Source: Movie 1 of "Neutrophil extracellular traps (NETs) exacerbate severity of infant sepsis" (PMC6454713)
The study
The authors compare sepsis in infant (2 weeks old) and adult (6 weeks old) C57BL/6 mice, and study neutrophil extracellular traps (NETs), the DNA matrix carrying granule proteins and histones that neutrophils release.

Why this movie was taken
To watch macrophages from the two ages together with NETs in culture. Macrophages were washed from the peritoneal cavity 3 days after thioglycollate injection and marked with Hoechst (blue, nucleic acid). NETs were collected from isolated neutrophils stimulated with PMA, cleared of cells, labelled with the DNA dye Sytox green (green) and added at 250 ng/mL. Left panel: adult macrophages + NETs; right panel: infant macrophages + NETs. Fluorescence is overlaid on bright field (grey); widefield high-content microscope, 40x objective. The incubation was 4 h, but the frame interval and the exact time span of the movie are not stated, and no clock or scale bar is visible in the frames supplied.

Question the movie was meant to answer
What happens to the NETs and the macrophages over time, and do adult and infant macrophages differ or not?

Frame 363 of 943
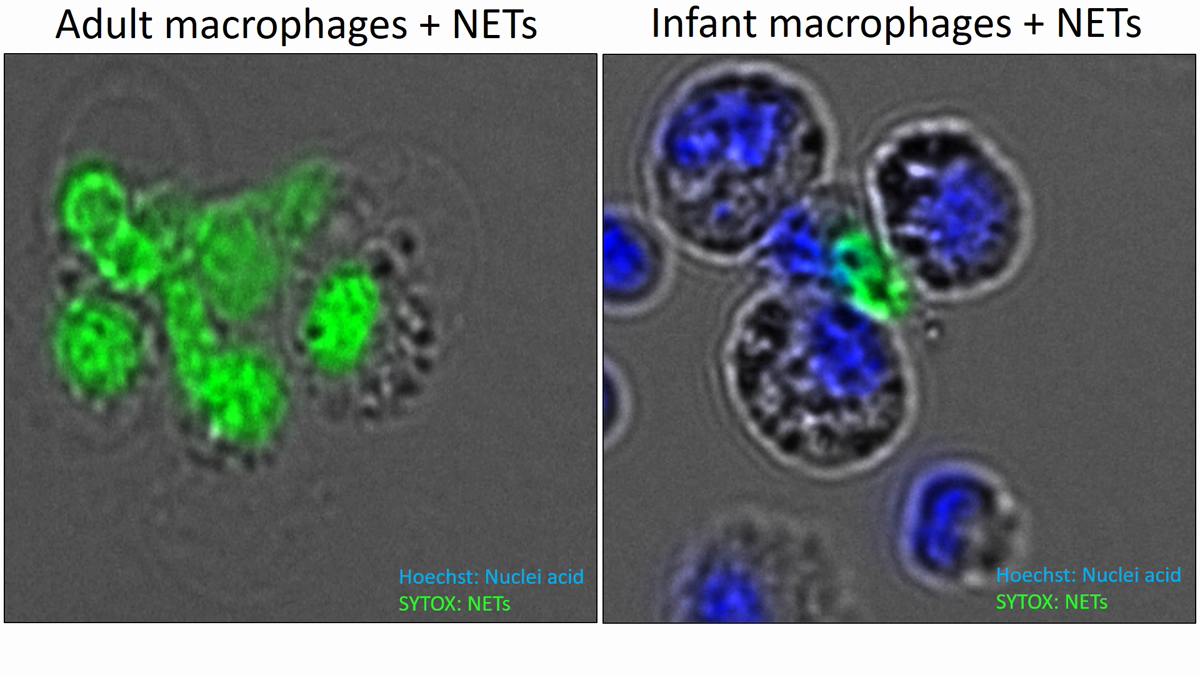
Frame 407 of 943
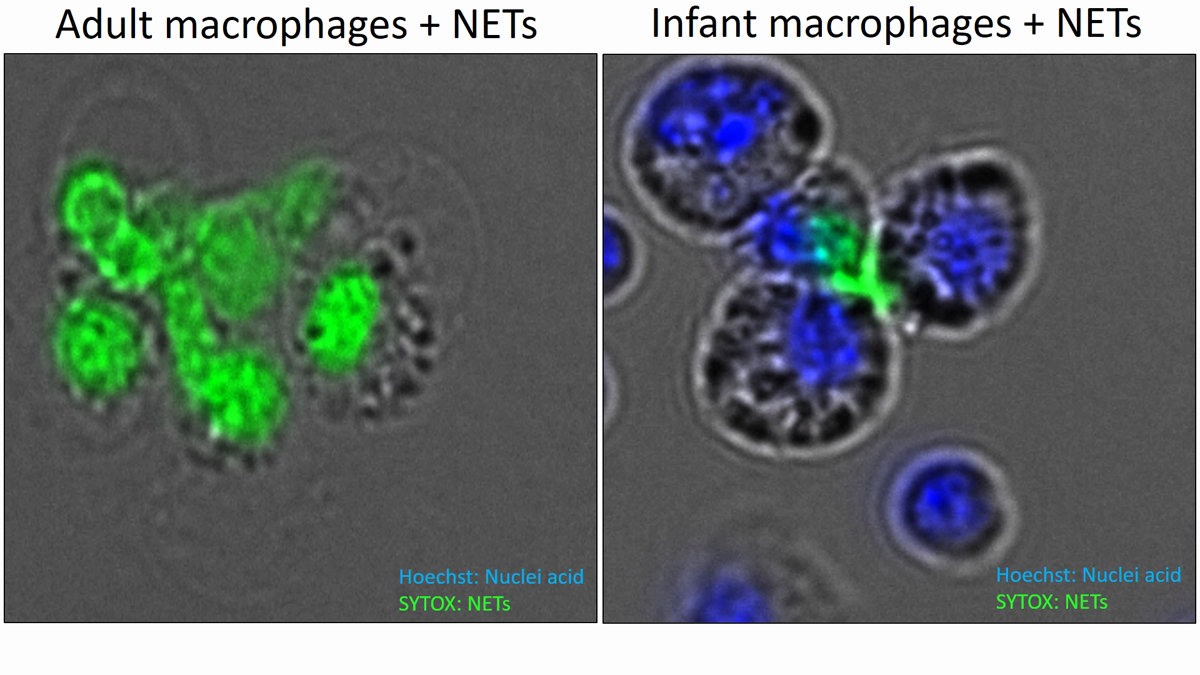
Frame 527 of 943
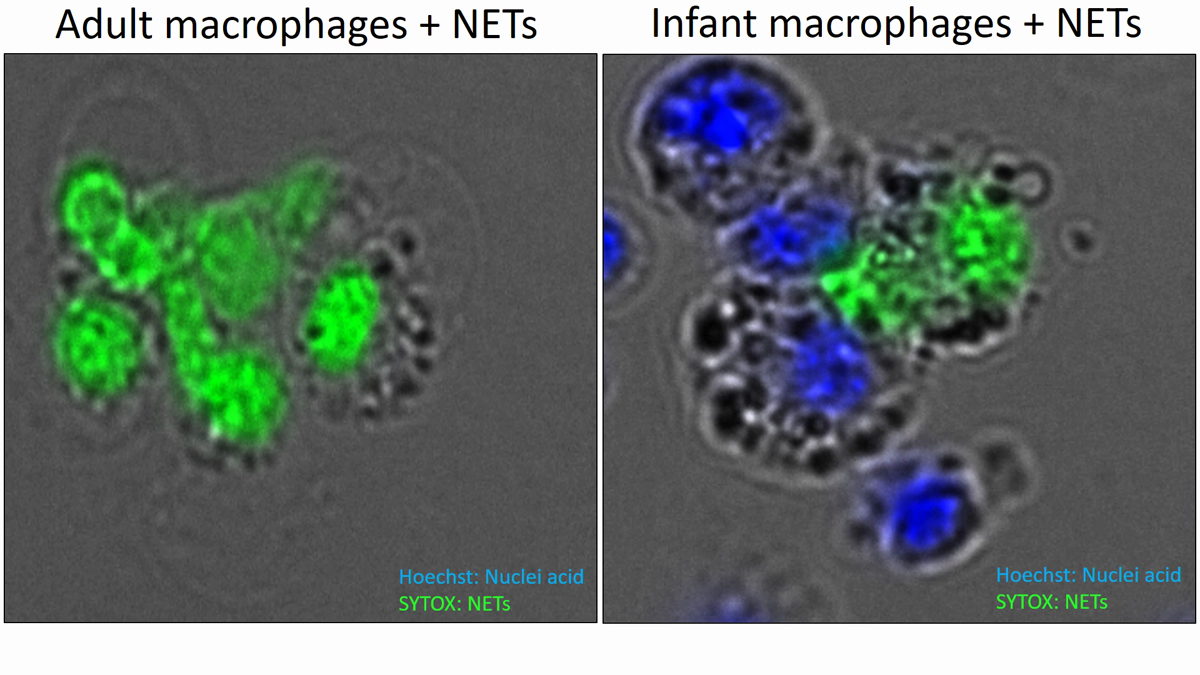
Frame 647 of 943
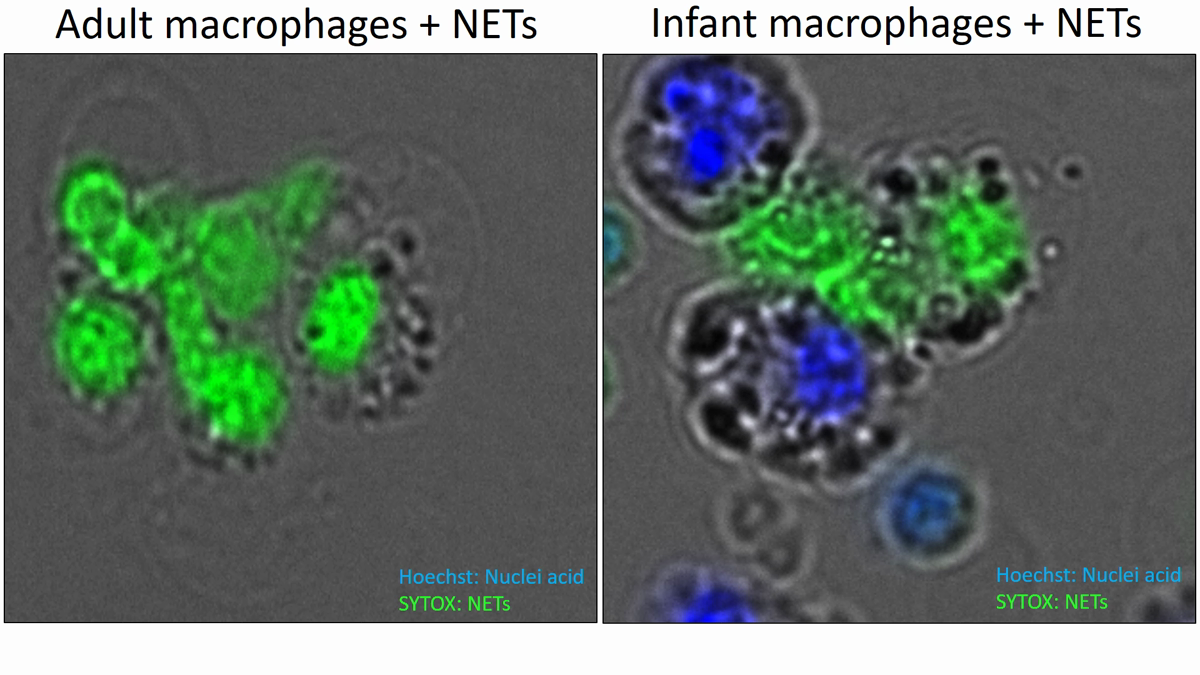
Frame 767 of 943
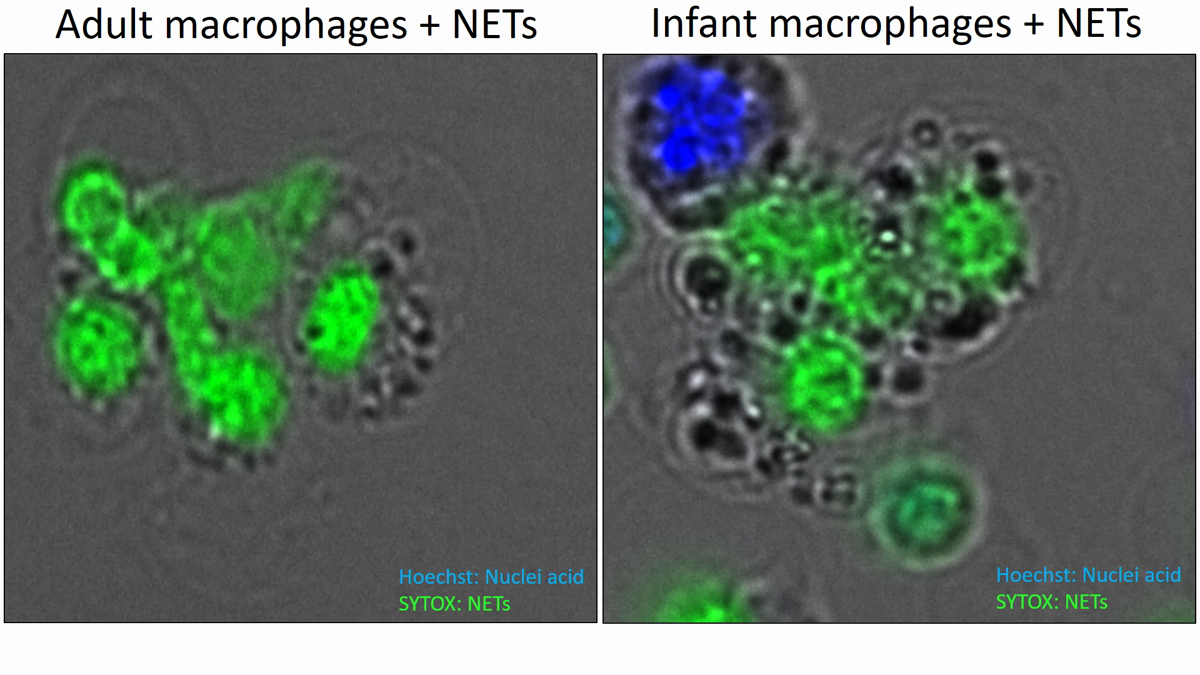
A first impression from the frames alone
Large vacuoles or droplets build up before infant macrophages lyse and survive the rupture. Seen: dark bodies enlarge along the margins of the flanking cell (about frames 403-483) and the lower cell (about frames 456-647). After Sytox fills each nucleus, the bodies persist as separate rounded objects to the end. The adult cells are granular but show less coarse vacuolation before death. Inference: these may be swollen endolysosomes, macropinosomes or neutral lipid droplets. Persistence after plasma membrane failure weakens a model in which all of these compartments burst first, and lipid droplets would survive especially well. It could mark a distinct pre-lethal state or simply a difference in lipid or thioglycollate loading between ages.

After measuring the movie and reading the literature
Dark bodies remain after some macrophages rupture
Two infant macrophages are already full of dark bodies when filmed; coarse bodies increase before death in one of them and in one adult cell, and individual bodies can be followed to the end of the film in that infant cell and that adult cell only.

The tests that would settle this cannot be run: there is no NET-free movie, no focal series and no marker for lipid, acid or swallowed fluid. What NETs do to these bodies, and what the bodies are, is untested.

What is seen is narrower than first written. Both infant macrophages measured are full of coarse dark bodies from their first moving image. The panels play in turn, so the infant cells' apparent calm for 333 frames is one repeated still.

A build-up before death appears in 1 of 2 infant cells. The flanking cell is flat in 0 of 12 settings below 0.05. The lower cell rises in all 12, and reaches the smallest p the test allows in 8; its core coarse area gains 32%. But the cell itself enlarges about 43% and its dark fraction falls from 0.33 to 0.26, so the bodies do not come to fill it.

This is not confined to infant cells. The adult right cell, finely granular at first, coarsens before leaking in 12 of 12 settings; the adult lower cell is mixed. One field per age allows no age comparison.

Survival is also partial. With nuclei and NET masked, bodies seen just after rupture are found again at the end in the lower cell (12 of 20, chance 2-6) and the adult right cell (4 of 5, chance 0-1). In the flanking cell they are not above chance (5 of 15, chance 2-5), although dark material remains there. At rupture the lower cell loses about a third of its coarse dark area, and matching bodies across rupture is only narrowly above chance; the adult cell's dark area also falls by more than half around rupture. Some of that may be lost edge shading.

Loose bodies in the flanking corpse appear with dark and with bright centres, so darkness probably depends on depth. A dark body could be lipid, an intact lysosome or one that has already leaked. The argument against a burst-first model therefore does not hold.

The parts are known. Vacuolated macrophages occur in thioglycollate exudates, organelles stay in pyroptotic corpses (the nearest paper), lysosomes lose acidity minutes before rupture, and NETs cause pyroptosis with lysosome rupture. The source paper prints these cells in Figure S5C without comment on the bodies; Figures 2, S2, S3 and S4 do not show them.

My reading, at about 0.55, is pre-existing inclusions, rearranged as cells enlarge and partly left behind; true enlargement in some cells of either age is the main rival, at 0.27.

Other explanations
1) True vacuole or endolysosome enlargement before death, in some cells of either age. For: lower infant and adult right cells, robust to leaving out the edge band. Against: flanking cell flat; lower-cell increase is no larger than its growth in area; no NET-free control. About 0.27.
2) Focus or shape change alone. For: loose bodies show both contrasts; adult dark area drops by more than half as the outline is lost, 253 to 279, as edge shading would. Against: the core-only measure also rises in the adult right and lower infant cells. About 0.13 alone.
3) Infant-specific pre-lethal state. Against: 1 of 2 infant cells and 1 adult cell; one field per age. About 0.05.
Lipid versus fluid content is a separate, untested question.

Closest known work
Nearest: PMC10611922 (opened), organelles including lysosomes stay in pyroptotic corpses while soluble proteins leave. Same: bodies remain after membrane leak. Differs: defined pyroptosis with markers, no NETs or ages. Left as new: only a bright-field instance in 2 of 3 NET-exposed macrophages.
PMC6294780 (opened): swelling before rupture, LysoTracker lost 6-9 min earlier, lysosomal protein spilled. It differs from PMC10611922 on spill, and tempers any claim that bodies are intact.
PMC5964241 (opened): NETs cause macrophage pyroptosis with lysosome rupture via HMGB1, RAGE, dynamin; no vacuole passage found.
PMC5718147 (opened): vacuolated large macrophages in thioglycollate peritonitis; no NETs.
PMC4329815 (abstract opening only): methuosis, death with enlarged macropinosomes; not tested here.

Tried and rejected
First dark-fraction measure rejected: edge shading merged with bodies. A check returned no output and was redone. Plain Spearman p values of a check replaced by circular-shift tests. Whole-box persistence correlation replaced by nucleus-masked body matching, which removed the flanking cell from the persistence count. An earlier reading that the lower cell's rise was mostly early was dropped: it is early for the whole cell, gradual in the core. An earlier claim that persistence held in 3 of 3 cells was dropped. Upper infant cell is cut by the panel edge, not measured. No age effect claimed. Searches on infant macrophage lipid loading and NET-linked vacuolation found no match.

